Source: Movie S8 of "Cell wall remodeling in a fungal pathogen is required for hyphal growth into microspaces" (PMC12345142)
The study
The authors place wild-type and mutant strains in a PDMS microfluidic device with very narrow channels (designed as about 1 µm, measured as 1.4 ± 0.2 µm wide; hyphae average 4.3 µm) and test which genes matter for growth in confined spaces.

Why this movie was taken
It is the wild-type recording, made to be compared with a separate movie of a mutant lacking the MAP kinase Mpk1. Microconidia are loaded in front of the channels. No dye or fluorescent marker is used. Two neighbouring channels are seen in the same field twice: the upper, darker panel appears to be the holographic image (brighter means higher refractive index, so organelles and dense material can be seen without labels) and the lower, grey panel DIC. One image every 80 min at 30°C, without medium flow; the printed clock is h:min, 00:00 to 08:00. The scale bar is probably 20 µm, as in the related figure.

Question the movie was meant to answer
How do wild-type hyphae behave at and in the narrow channels, and does their refractive appearance change over time?

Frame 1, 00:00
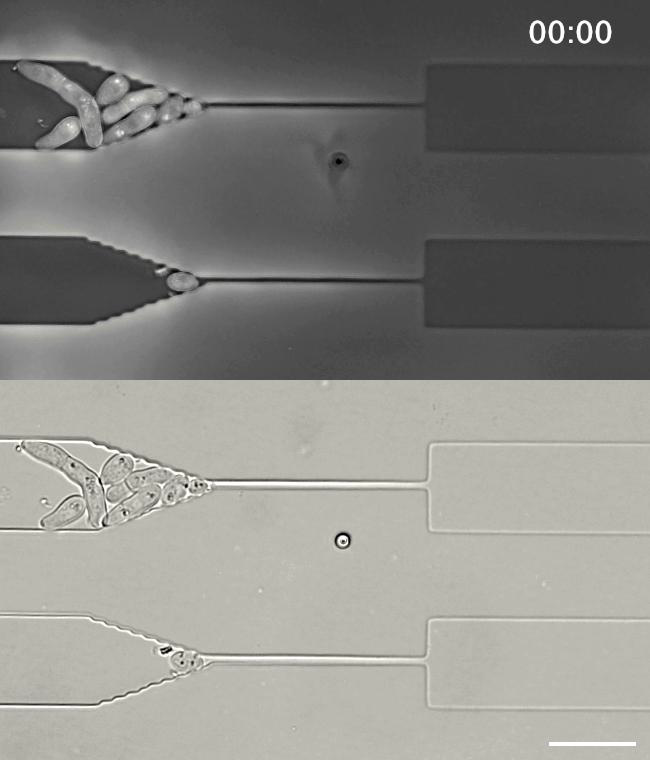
Fusarium oxysporum spreads by tip growth. A microconidium takes up water, picks a site of polarity and sends out a germ tube. In filamentous fungi generally, turgor pushes the apex forward while secretory vesicles deliver membrane and wall-building enzymes to it. The wall there must stay soft enough to extend but strong enough not to burst. Here, hyphae that average 4.3 µm wide meet a channel of about 1.4 µm, so to pass they must narrow the tip, keep vesicles arriving and draw cytoplasm and organelles through behind it. Mpk1 belongs to the cell-wall integrity pathway, which in other fungi senses wall stress and drives repair. This wild-type recording shows what an intact pathway allows.

At time zero the cells are still on the loading side. Several are wedged together in the upper funnel and a single oval conidium sits at the lower entrance, while both channels and the chambers beyond are empty. The cells nearest the upper mouth are small and round, but others behind them are already 12-16 µm long and club-shaped or stretched, so germination is probably beginning. One bent cell of nearly 30 µm is either a germling or a larger spore. All are brighter than the medium, as expected for intact, dense cytoplasm, and the brighter granules inside are probably lipid or other stored reserves that could fuel germination.

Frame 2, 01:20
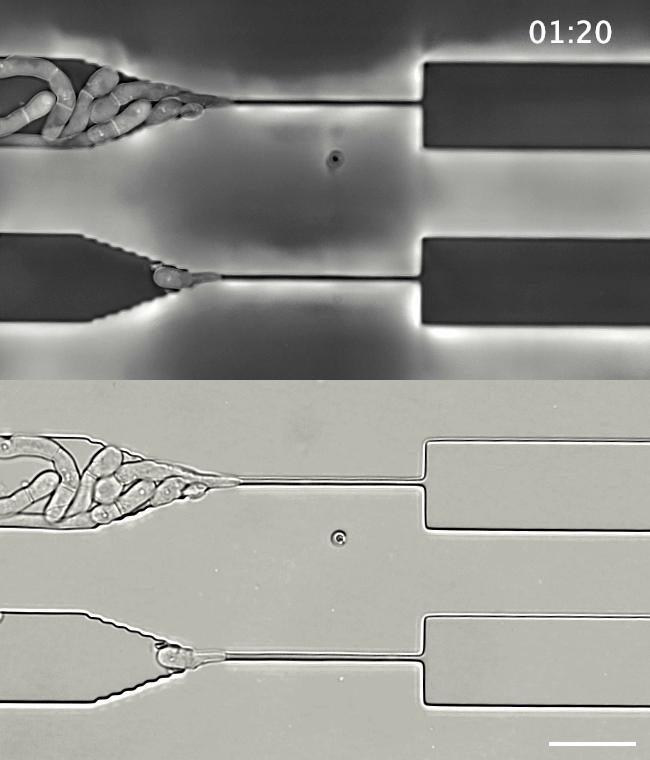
The conidia have germinated, and the wild type is now growing by polarised extension. In the upper funnel the cells have lengthened into hyphae that fill and bend around one another, some heading back out of the funnel, so not every germling is aimed at the channel. The upper leader is not the small conidium that lay at the mouth: an elongated cell behind it has grown about 16 µm past it and pressed it aside. Bright cross-walls in several cells are probably septa, which would mean that growth is already accompanied by compartment formation.

At both mouths the leading tip is now a narrowing wedge that reaches a few micrometres into the entrance, with the rest of each channel still empty. The rear of the lower conidium lies about 2 µm farther back, either because the cell swelled as it germinated or because the tip pushed against resistance. The wedges look wider than the empty channel did there, so turgor may also be spreading the soft PDMS. Bright granules are less obvious, perhaps because reserves are being used, but the holographic background shifted too much to compare density.

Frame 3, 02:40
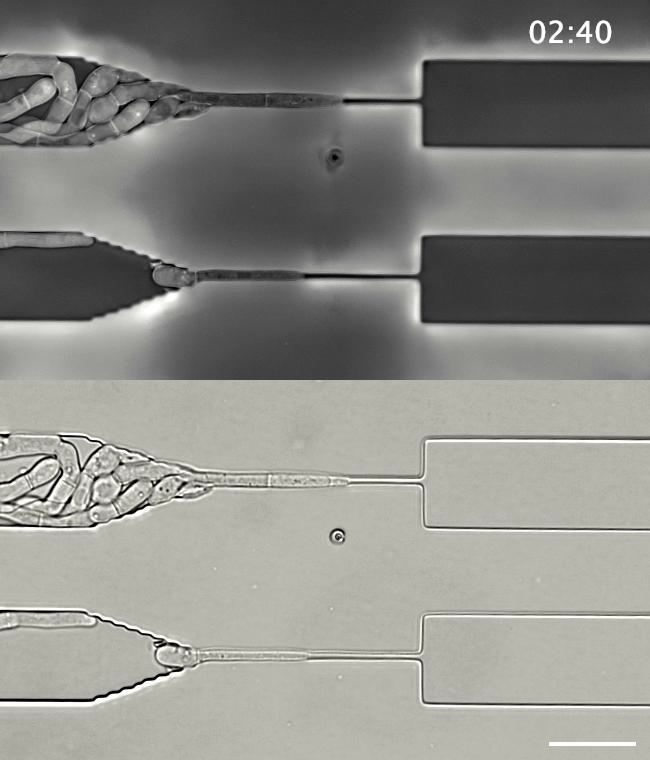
Both wild-type hyphae are now invading the channels by sustained tip growth. In 80 min the upper tip advanced about 26 µm and the lower about 20 µm, so confinement did not stop apical wall building. Behind the tips the hyphae are roughly 2.5-3.5 µm wide, narrower than the 4.3 µm average but wider than the empty channel ahead. This supports the earlier idea that turgor spreads the PDMS: a tapered apex probably enters first, and the wall behind it widens until the elastomer resists. The upper apex tapers over a long distance, while the lower is blunter.

A cross-line about 18 µm behind the upper tip is probably a septum, suggesting that compartments still form under compression. The lower conidium's rear has moved no further, so the cell is probably wedged and anchors the push.

The confined hyphae look darker than funnel cells. Their cytoplasm may be more dilute, and small dark spots near the upper tip may be vacuoles, but thinness and the surrounding PDMS could also lower the signal. Another hypha has grown into the lower funnel along its wall.

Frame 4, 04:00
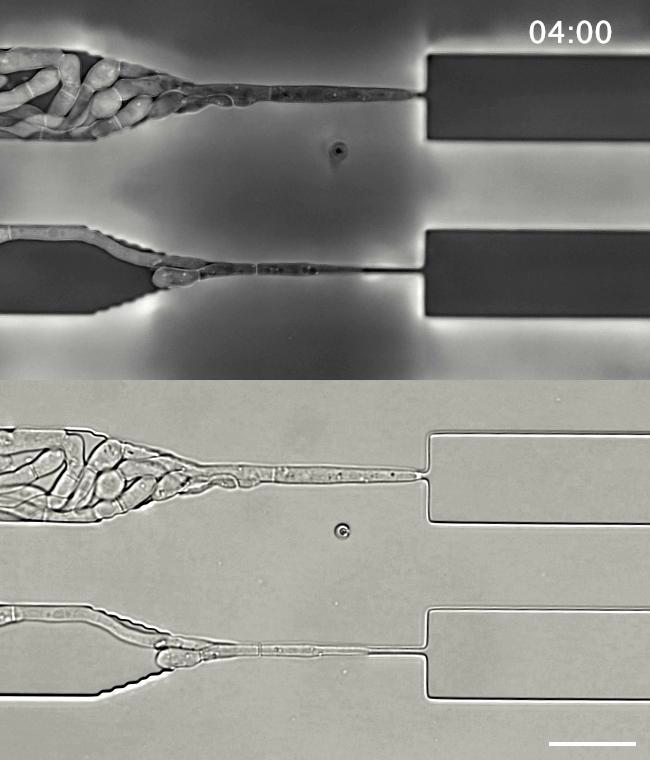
The wild type keeps extending through both channels, but more slowly: the upper tip gains about 16 µm and nearly reaches the exit, while the lower gains about 13 µm, against 26 and 20 µm before. Resistance probably rises as more wall presses on the PDMS, though poorer supply in unstirred medium could also slow growth.

The upper septum stays fixed relative to the channel while the apex advances, so growth comes from the tip and the older hypha is not sliding forward. A cross-line has appeared in the lower hypha, probably a new septum. The upper hypha has thickened to roughly 3.5-4 µm, close to its unconfined width, which supports turgor stretching the channel behind the thin apex.

Dark spots are clearer in both confined hyphae, strengthening the case for vacuoles, which would fill volume with little dense cytoplasm. Other hyphae now crowd both mouths: a lobed one wedges beside the upper leader, and the lower wall-following one reaches the entrance beside the conidium.

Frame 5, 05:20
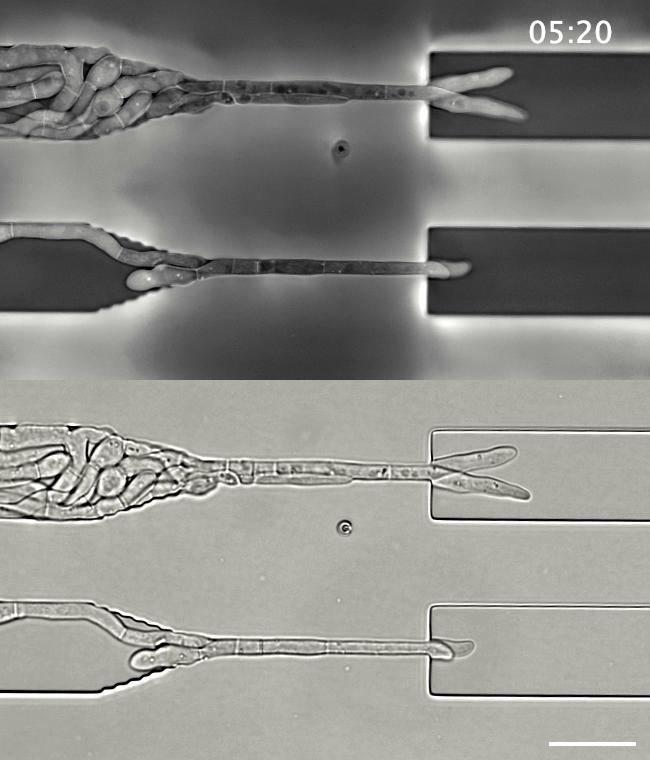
Both wild-type hyphae have crossed the channels and resumed nearly unconfined growth, so the squeezed tips stayed competent to extend and branch. The upper hypha emerges as two diverging branches about 20 and 23 µm long, probably from apical splitting or early branching as resistance fell away. The lower crossed its last 15 µm and extends about 10 µm beyond, where overlapping lobes suggest it is branching too. This rebound weakens limiting supply as the cause of the slowdown, although fresh medium beyond the exit could help.

Behind the tips, former tapers have widened to about 3-3.5 µm, consistent with turgor stretching the PDMS, and new septa divide both hyphae while older ones hold position. A second hypha has advanced about 20 µm beside the upper leader.

The emerged tips look denser, perhaps cytoplasm-rich, but brightness steps sharply at the PDMS edge, so surroundings explain part of it. The lower conidium now reaches about 6 µm farther back, by swelling or displacement, so its wedged-anchor role is doubtful.

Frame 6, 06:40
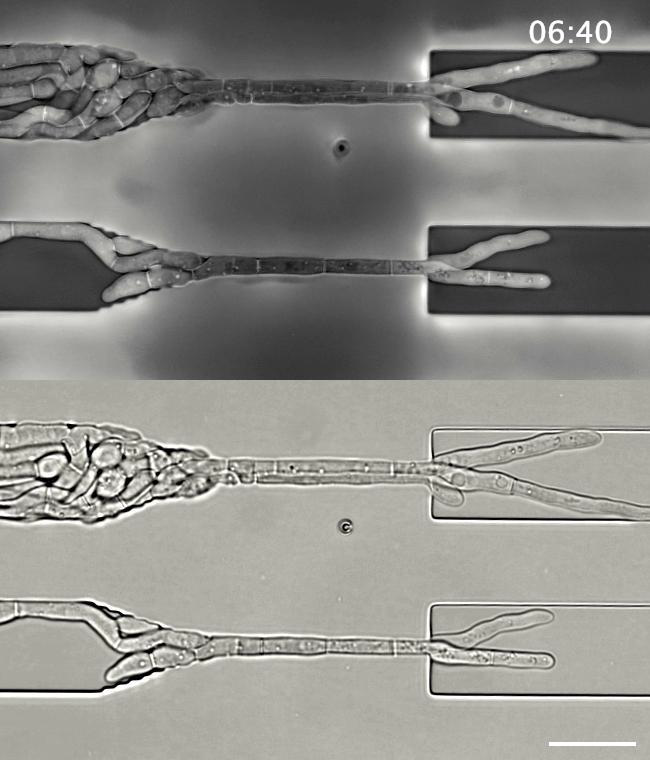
The wild type is now colonising the far chambers, with growth after confinement at least as fast as the first invasion. The upper branches advance about 20 µm and more than 28 µm, the longer leaving view. The lower hypha's overlapping lobes have separated into two branches, each reaching about 27 µm beyond the exit, which confirms branching there.

The second upper hypha has also crossed, gaining about 26 µm and emerging beside the leader. Together they span about 5.4 µm, so the PDMS has been pushed far beyond its designed width.

New septa divide a branch in each chamber and the lower hypha just before its exit. Large, round, low-index bodies in the upper branch, probably vacuoles, lie behind its septum, while the cytoplasm ahead looks denser. This suggests ageing compartments also vacuolate outside confinement, although the brightness step at the PDMS edge still complicates comparison with the channel.

The lower conidium's rear has extended another 5 µm or so, tapered and become septate, so its earlier displacement was probably growth of a second germ tube.

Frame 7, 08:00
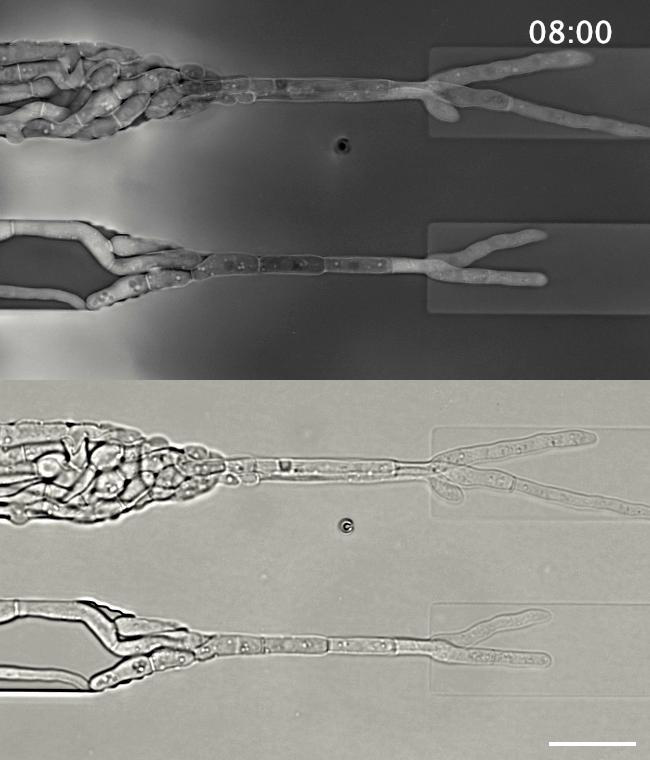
Growth stops in the far chambers but not on the loading side. The visible tips in both chambers stand still or draw back by about 1 µm. In the lower funnel the conidium's second germ tube gains about 4 µm, and a thinner hypha has come in along the opposite wall until its tapered end abuts it. A dark gap separates the two rounded cells, so they have met but not visibly fused.

The far compartments have probably lost water. In the lower channel the stretch ahead of the last septum before the exit turns much brighter than the compartments behind it, with a sharp step at the septum and almost no change in width, about 3.3 µm. In the upper channel the two hyphae together narrow from about 5.4 to 4 µm over the same stretch, mostly in the leader ahead of its septum, while both stay wide behind. Stretched PDMS would squeeze a slack compartment in this way, but the lower hypha's steady width makes turgor loss less certain there. The step suggests restricted exchange through the septal pore. In other ascomycetes, Woronin bodies seal pores after wounding (PMC5745230), but no plug is seen here.

The chambers, darker than the PDMS since 01:20, now match it or are slightly brighter, while the lower funnel stays dark. Concentrated medium on the far side would explain this and draw water from the hyphae; ceiling collapse fits less well. The chambers were also faint at 00:00, so such shifts are reversible. The upper branch's round vacuoles have given way to a diffuse dark zone.

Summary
*Fusarium oxysporum* extends at its hyphal tips, where turgor drives a soft apex forward and wall synthesis keeps pace. By 01:20 the wild-type conidia had germinated and pushed tapered tips into both channel mouths. By 02:40 the leading hyphae had advanced another 20-26 µm, then slowed to 13-16 µm per interval by 04:00. Septa held position while the apices moved, so growth came from the tips. The hyphae widened behind each thin apex, probably because turgor stretched the PDMS. Both had crossed by 05:20. The upper had branched and the lower showed overlapping lobes, confirmed as two branches at 06:40, when a second upper hypha had also crossed. By 08:00 growth in the far chambers had stopped. The compartment just before the lower exit had brightened without thinning, and the upper pair had narrowed from about 5.4 to 4 µm, while hyphae on the loading side kept growing. In the same interval the far chambers came to match or slightly exceed the PDMS in refractive index, so concentrated medium drawing water from the hyphae is a more likely cause than delayed confinement damage.

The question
The behaviour is answered clearly: wild-type hyphae taper, enter, traverse, emerge and branch (01:20 to 06:40). The refractive part is answered only partly. Confined hyphae look darker than funnel cells from 02:40, and dark, probably vacuolar bodies become clearer at 04:00. Emerged hyphae look brighter at 06:40, while channel compartments remain dark. However, brightness shifts at the PDMS edge, and vacuole-like bodies also appear in an emerged branch at 06:40 and in the unconfined lower conidium at 08:00, so compartment age may contribute. At 08:00 the lower compartment just before the exit brightens sharply up to its septum. In the mutant recording a tip compartment inside a channel also turns bright up to a septum, but there the far chambers are brighter than the PDMS throughout. The medium must therefore be matched before such brightening is assigned to the mutation or to confinement. Two channels without the mutant cannot show what Mpk1 contributes.

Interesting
1. Hyphae probably stretch the channel by turgor. They fill well over 1.4 µm, the lower one widens from about 2.6 to 4.2 µm between 02:40 and 06:40 at the same place, and two side by side span about 5.4 µm. I am fairly sure of the widening, less of the force. Beads embedded in PDMS of known stiffness, plus an osmotic shock, would measure it.

2. Septa may isolate stressed compartments. At 08:00 brightness steps sharply at the last septum before the lower exit, and the upper leader narrows just ahead of its septum. Sealing is plausible but unseen; slower water loss behind the septum could look similar. Laser-puncturing a terminal compartment with tagged Woronin bodies and a cytoplasmic dye would test it.

3. Release from confinement may trigger branching, but the evidence is weak. Both leaders here branched around the exits (05:20, 06:40). In the companion wild-type recording, however, two of three leaders left unbranched and the third formed a side branch near the exit only after its tip had grown on tens of micrometres. Channels of different lengths and widths, with a labelled Spitzenkörper, would show whether branching follows the exit or the distance grown.

